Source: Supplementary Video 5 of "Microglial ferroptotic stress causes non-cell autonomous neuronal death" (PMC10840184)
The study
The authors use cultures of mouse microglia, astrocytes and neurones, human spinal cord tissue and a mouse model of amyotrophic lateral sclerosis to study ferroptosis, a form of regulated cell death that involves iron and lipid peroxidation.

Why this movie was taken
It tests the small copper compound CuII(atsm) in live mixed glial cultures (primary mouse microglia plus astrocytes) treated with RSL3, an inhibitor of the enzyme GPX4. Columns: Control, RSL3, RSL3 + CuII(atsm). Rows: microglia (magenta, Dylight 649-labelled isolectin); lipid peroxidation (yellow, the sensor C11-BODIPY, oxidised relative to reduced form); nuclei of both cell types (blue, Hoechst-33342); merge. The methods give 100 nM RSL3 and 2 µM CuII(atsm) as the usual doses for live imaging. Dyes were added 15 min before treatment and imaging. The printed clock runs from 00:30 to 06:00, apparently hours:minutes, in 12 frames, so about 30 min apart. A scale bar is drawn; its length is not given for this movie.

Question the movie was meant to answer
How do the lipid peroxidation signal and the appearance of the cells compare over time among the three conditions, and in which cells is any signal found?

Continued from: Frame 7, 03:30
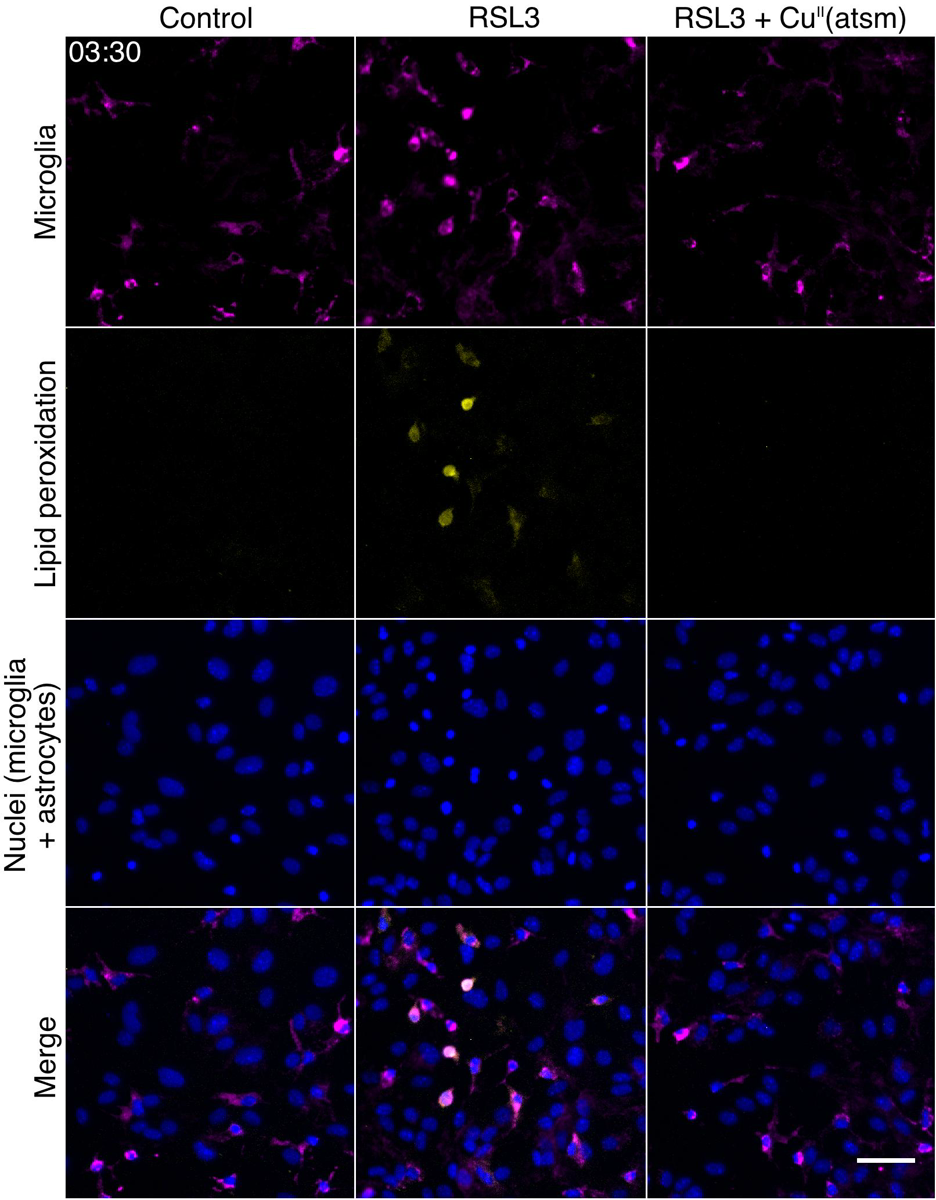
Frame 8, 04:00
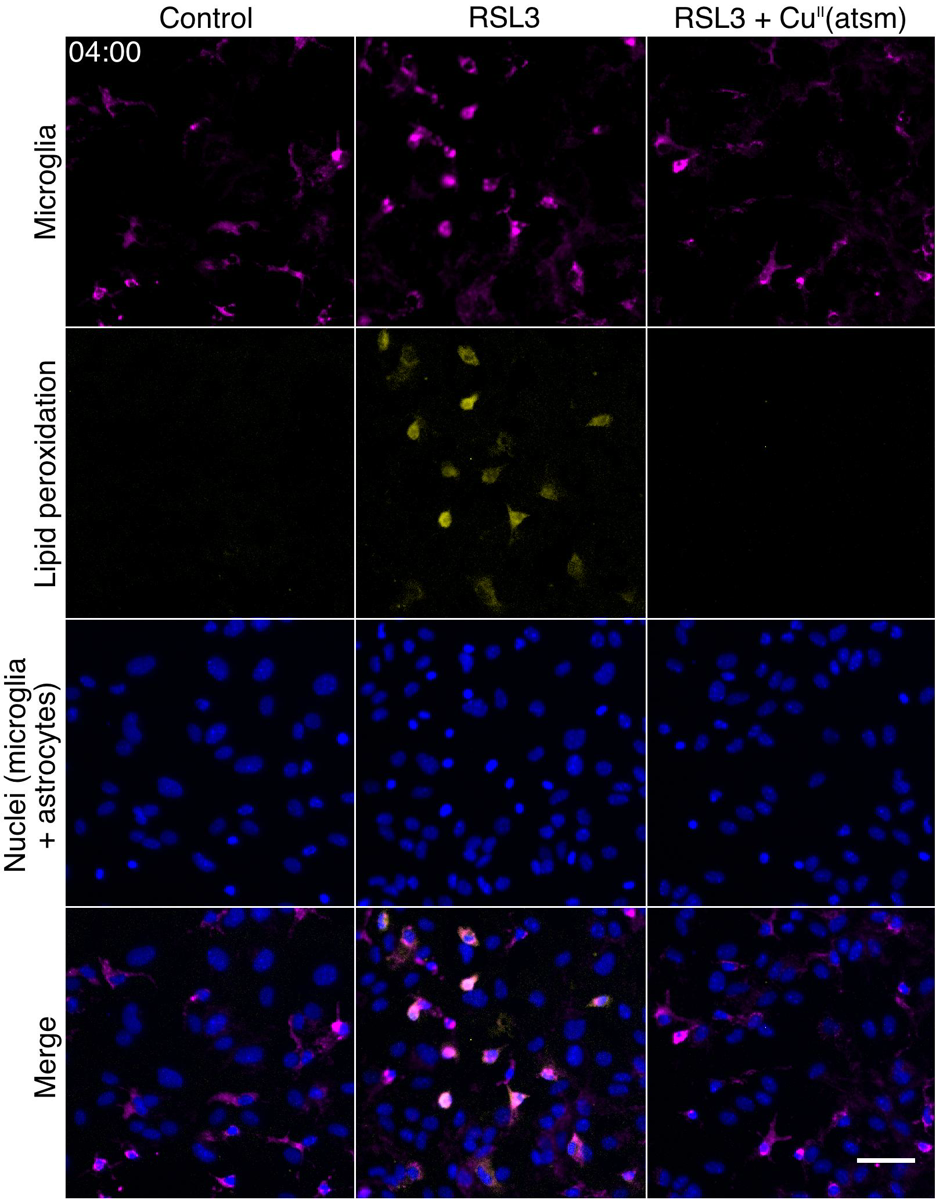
Peroxidation recruits its largest group of RSL3-treated cells in this half hour, from about ten oxidised bodies to about sixteen, while the cell that oxidised first passes its peak. Its oxidised C11-BODIPY has lost the bright core and fallen to about half, although nucleus and isolectin persist. Real repair of the lipids is unlikely with GPX4 blocked. The cell may instead have spent its oxidisable lipid, redistributed sensor as membranes fail, or shifted in focus, and one cell cannot decide.

Elsewhere the sequence repeats: a process-bearing microglia beside it has shifted, shortened and become clearly oxidised, and the third positive cell is now a smooth, strongly oxidised oval. Another positive cell keeps its processes despite strengthening, so the delay before rounding varies. The strongly isolectin-labelled neighbour remains negative.

The patch without isolectin has strengthened into a ragged shape with no obvious nucleus. It could be a thin astrocyte region or poorly labelled microglia, so signal is mainly, not demonstrably only, microglial. CuII(atsm)-treated microglia still reshape and extend processes without cell-shaped oxidation.

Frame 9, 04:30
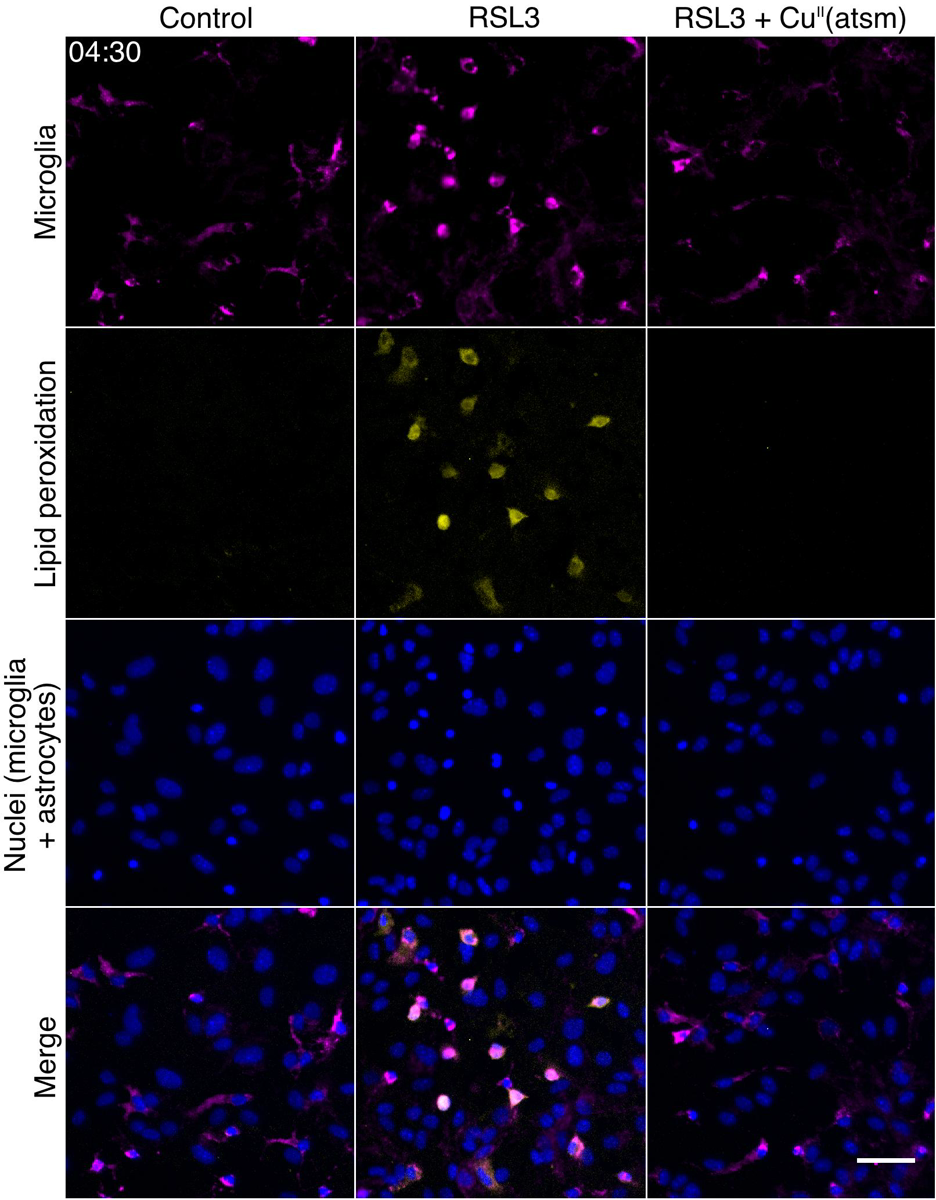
The earliest oxidising RSL3-treated microglia appear to pass a peak of oxidation in turn. The upper of the first two cells now loses about half its oxidised C11-BODIPY signal and becomes dim and patchy, as its lower partner did by 04:00, while neighbours stay bright or brighten. This order makes a focus shift less likely. Isolated RSL3-treated microglia in a companion movie rise and fall in the same staggered way, so the phase belongs to microglia and needs no astrocytes. In another companion movie showing both sensor forms, three dimming microglia kept their reduced form, so wholesale sensor loss is not the simplest reading. Both cells keep nuclei and isolectin, so lysis is still not shown.

Later-recruited microglia continue from oxidation to collapse. The process-bearing cell beside the first round one becomes a ball holding two touching nuclei, probably a binucleate cell, and another nearby also rounds. A triangular cell shortens its lower process, probably as adhesion and actin fail.

An oxidised cell near the top has little isolectin, so its identity is uncertain; presumed astrocyte nuclei look unchanged. In control, a weak oxidised patch that built up gradually now overlies part of a process-bearing microglia. With CuII(atsm), microglia remodel without even that, one stretching into a long, slender form, consistent with maintained motility and protection.

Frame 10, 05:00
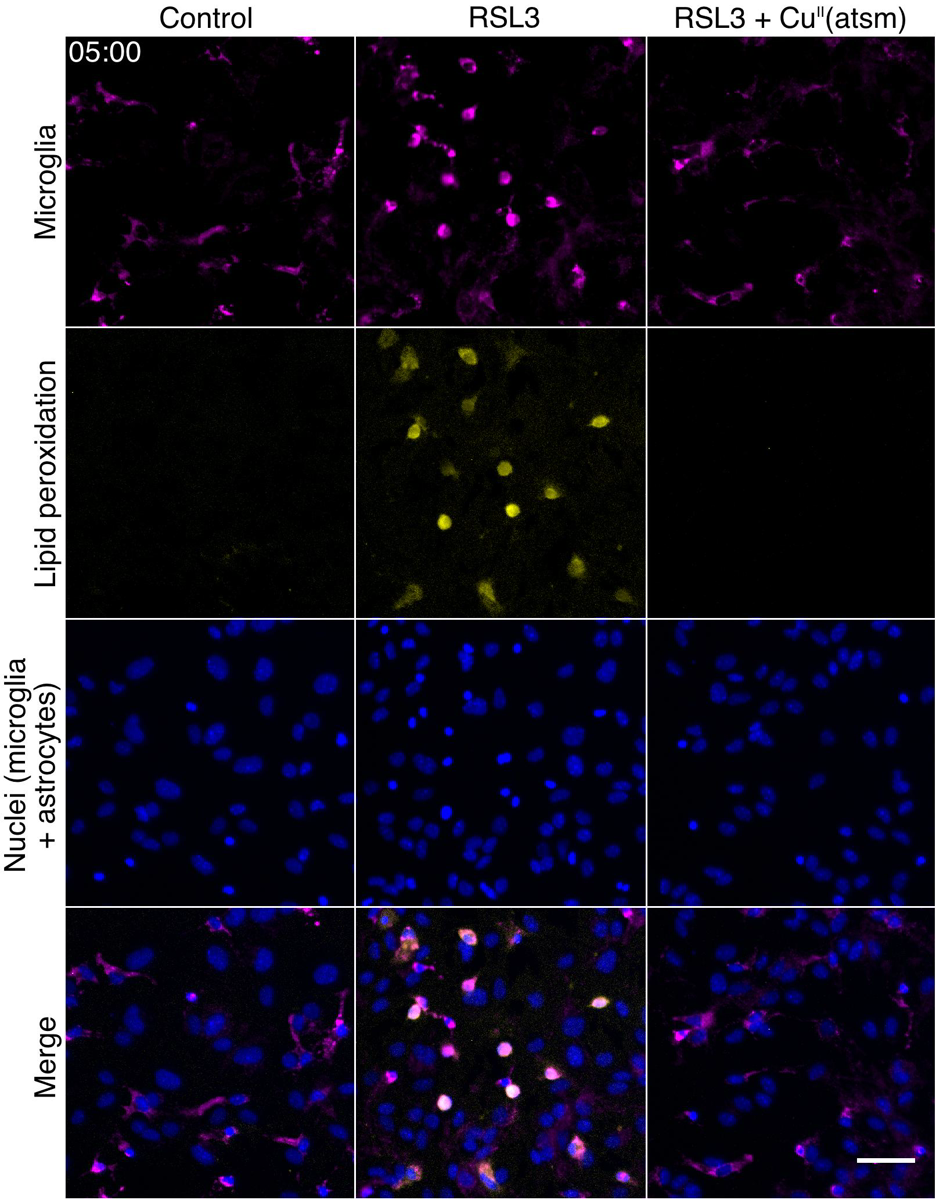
The later-recruited RSL3-treated microglia are now completing the step from oxidation to collapse, while a much weaker oxidised signal spreads through the layer around them. The triangular cell has lost its remaining corners and become a smooth, strongly oxidised ball, and the cell just above it has also rounded. The positive cell far to the right has shortened too. Peroxidation has probably disabled membrane-anchored adhesion and cortical actin, yet nuclei and isolectin remain, so these cells are collapsed but not shown to be lysed.

The diffuse oxidised C11-BODIPY between the microglia has roughly doubled in half an hour and covers presumed astrocyte territory, with dark gaps. Control has far less and the CuII(atsm) culture essentially none. In a companion movie, 200 and 500 nM RSL3 lights up the whole layer, so this is probably slow, low-level oxidation of astrocyte membranes, although stray light or released sensor could add to it. The ragged patch without isolectin has lost about half its contrast against this signal, and nearby nuclei are unchanged.

Some microglia still escape: in the upper left, isolectin-labelled cells without clear oxidised signal extend thin, beaded processes beside an oxidised neighbour, so proximity to a damaged cell does not by itself disable them. A process-bearing microglia near the top is now faintly oxidised. CuII(atsm)-treated microglia keep reshaping without cell-shaped oxidation.

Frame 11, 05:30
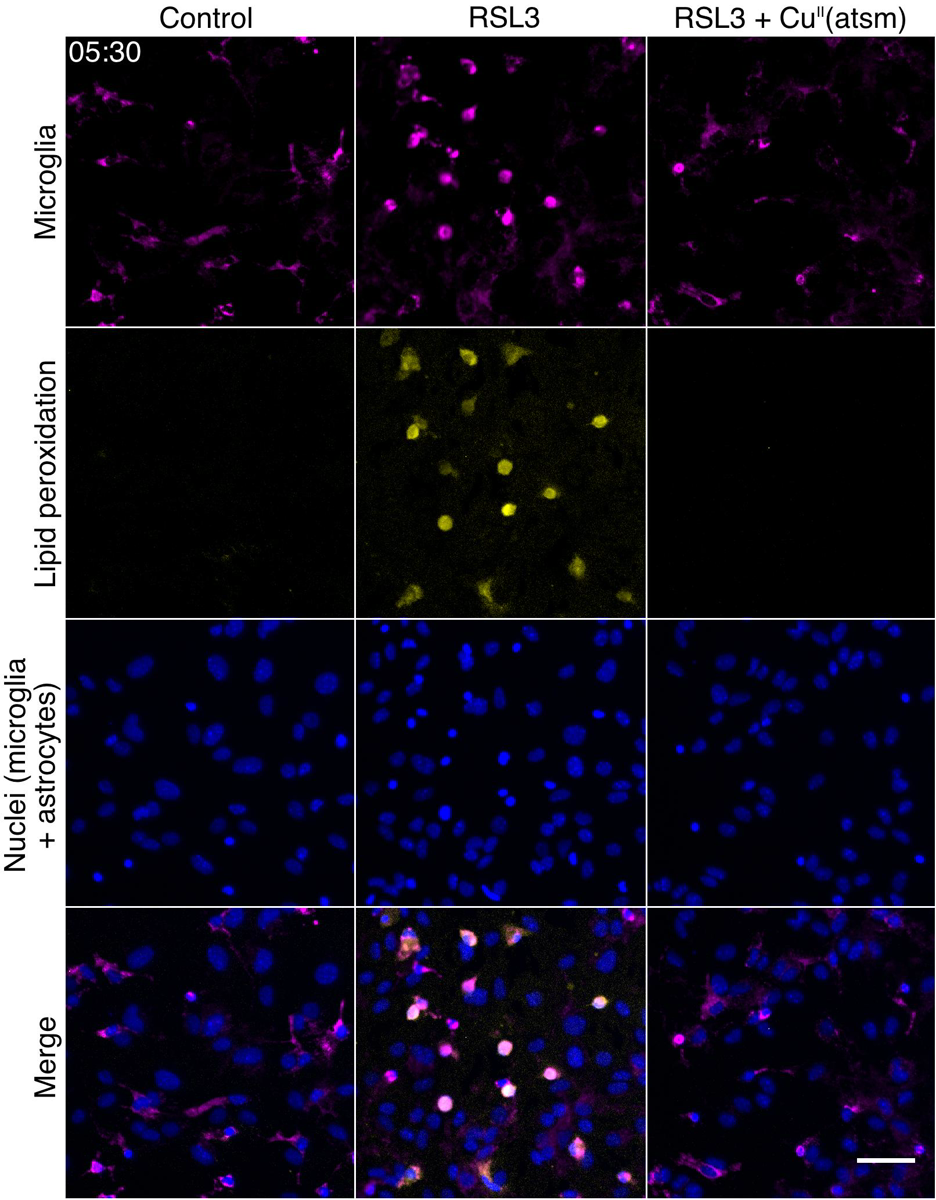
Peroxidation in the RSL3-treated culture is now mostly maturing within microglia already affected, with little new recruitment. The process-bearing microglia near the top, only faintly oxidised at 05:00, now shows oxidised C11-BODIPY throughout a broad, angular body, again before rounding. The positive cell far to the right, further along, draws in its pointed ends and rounds. The third cell to oxidise, now a ball, is swelling: its isolectin outline and its nucleus are each about a sixth larger in area, while its oxidised signal dims by about a tenth, as dilution over a larger cell would predict. In other cells, ferroptotic membranes develop nanometre pores that let water in before bursting (PMC8167089), which may be happening here, but its nucleus and isolectin persist, so lysis remains unproven.

With CuII(atsm), one microglia has rounded into a compact, bright ball without oxidised sensor, while its neighbour spreads. This is probably ordinary remodelling, as in control, although another form of stress is possible. It suggests that CuII(atsm) limits lipid oxidation without holding microglia in one shape, so protection should be judged by oxidation together with lasting collapse.

The presumed astrocyte nuclei remain unchanged, and some RSL3-treated microglia still lack clear oxidation.

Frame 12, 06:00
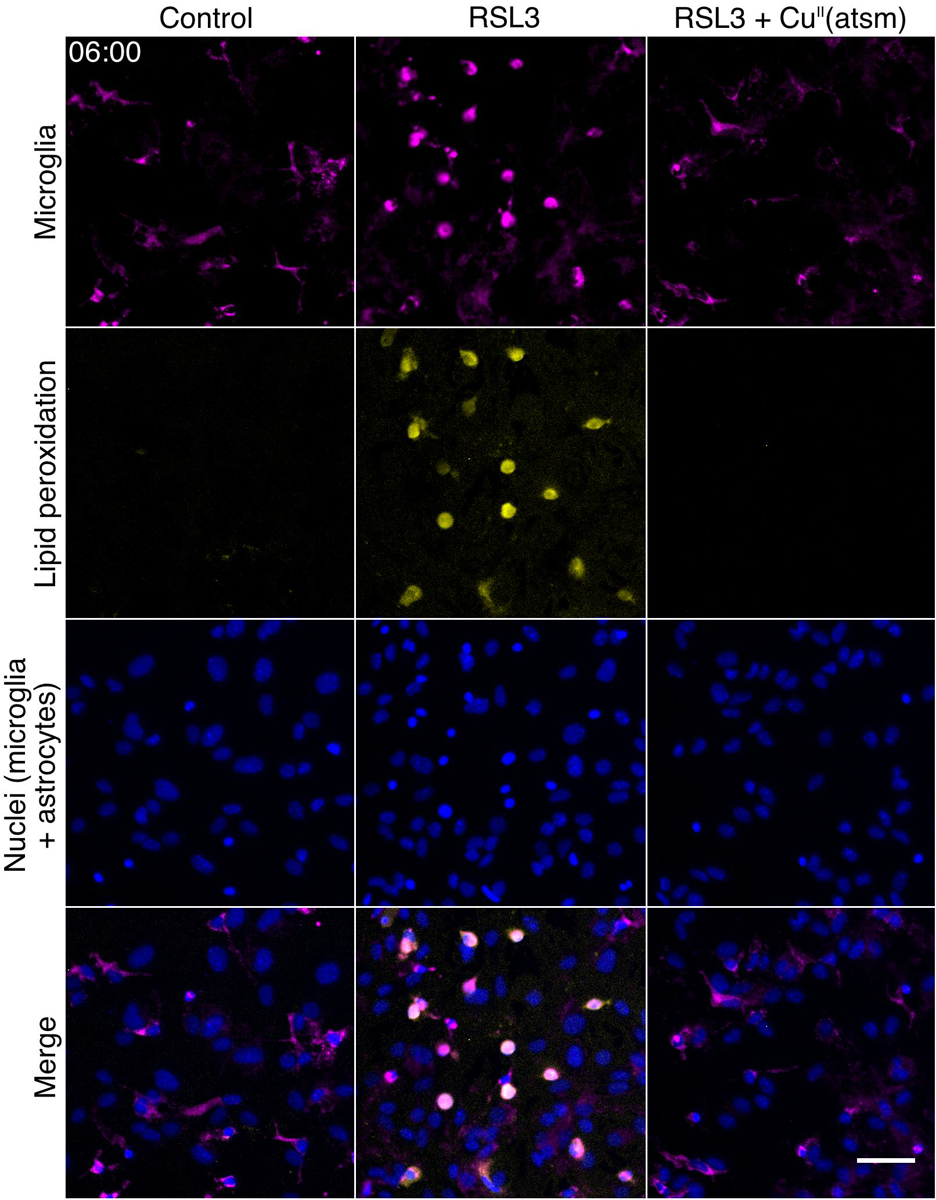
The oxidised RSL3-treated microglia continue to collapse, but one shows that early rounding is not final. The broad, angular cell near the top, strongly oxidised at 05:30, has become a compact ball within half an hour while its nucleus kept its size, and an oxidised, spread cell at the upper left has drawn together too. By contrast, the far-right cell has regained pointed ends while still oxidised. My reading of its rounding as a further stage was therefore premature: it probably retains some working actin and adhesion.

With CuII(atsm), the compact, bright microglia has reopened into an irregular, process-bearing shape and a neighbour has spread branches, which supports ordinary remodelling over lasting stress. Oxidised C11-BODIPY remains at specks there. Control has weak patches as well, over process-bearing microglia and much dimmer than in RSL3, so some baseline or light-driven oxidation occurs without collapse.

Over six hours, strong peroxidation appears mainly in microglia, staggered and usually before rounding. The diffuse signal across the layer keeps rising with RSL3, so the presumed astrocytes are probably oxidising weakly too, although their nuclei look unchanged. CuII(atsm) suppresses both signals in this field. Since collapsed cells keep nuclei and isolectin, ferroptotic death is likely but lysis is not shown.

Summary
In this mixed culture, GPX4 normally reduces the membrane lipid hydroperoxides that, with iron, would feed radical chain reactions. With RSL3, C11-BODIPY oxidation began as a weak patch over one isolectin-labelled microglia at 01:00 and was clear in two by 01:30. It strengthened within those two until 02:30, then appeared in scattered further cells: about ten oxidised bodies by 03:30 and sixteen by 04:00, after which few joined. The delay probably reflects antioxidant reserves running out at different times in different cells. Oxidation usually came before loss of processes and rounding, probably as damaged membranes lost adhesion and cortical actin control. The first cell was already compact, however, and one rounded cell partly re-extended at 06:00. The first two cells dimmed to half or less of their peak by 04:00–04:30 but kept their nuclei and isolectin, so ferroptosis is likely but rupture was not shown. A far weaker, diffuse oxidised signal also rose across the surrounding layer, most clearly from 05:00. Control and CuII(atsm)-treated microglia kept remodelling and became more branched. CuII(atsm) is reported to trap lipid radicals (PMC13024704), but the movie does not show how it acts, nor GPX4 activity itself; RSL3 can also hit thioredoxin reductase 1 (PMC10149367).

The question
Within these fields, the movie answers the comparison clearly. RSL3 produces strong, growing lipid oxidation and lasting collapse of many microglia. With CuII(atsm), only specks appear and microglia stay process-bearing, much like control, which shows just weak patches and background. The share of isolectin area in thin processes rose from about 17 to 40% in control and 27 to 41% with CuII(atsm), but fell from 31 to 18% with RSL3. The 02:00, 03:30, 04:00 and 06:00 frames show the oxidation best against 00:30.

The cell-type answer is partial. Nearly all strong signal overlies isolectin-labelled microglia, which fits primary microglia being more sensitive to RSL3 than astrocytes in other work (PMC9469838). A ragged patch lacked isolectin, and the diffuse signal covers presumed astrocyte territory; in a companion movie, higher RSL3 doses oxidise the whole layer. Astrocytes are therefore probably slower or less affected rather than exempt. They are identified only by unlabelled nuclei, which stayed largely unchanged. One field per condition, unmatched starting microglia and no death marker leave the size of the protection and its effect on survival untested.

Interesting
Oxidised signal fades in the first two rounded cells (04:00–04:30) while later cells stay bright. Isolated microglia with RSL3 do the same in a companion movie, so it is probably a real late phase. Three dimming cells in another companion movie kept their reduced sensor, which argues against simple leakage; spent oxidisable lipid or redistribution are alternatives, and the cause is uncertain. Imaging both sensor forms with a membrane-impermeant DNA dye and z-stacks would separate these.

Some microglia resist beside oxidised neighbours, including a strongly labelled cell close to the first round one, and recruitment looks scattered. Cells may differ in labile iron, glutathione or FSP1. I am fairly confident of the variation, less so that neighbours have no influence. Iron and glutathione sensors before RSL3, with spatial statistics on onset times, would test this.

In control, faint oxidised signal over a process-bearing microglia builds from about 03:00, with another patch by 05:30–06:00, and neither these nor the diffuse background is evident with CuII(atsm). Basal or light-induced peroxidation, or autofluorescent lysosomes, could explain the patches; if peroxidation, CuII(atsm) suppresses it below even the control level. My confidence is low, as they are near background. Unstained cells, reduced illumination and CuII(atsm) alone would distinguish these.

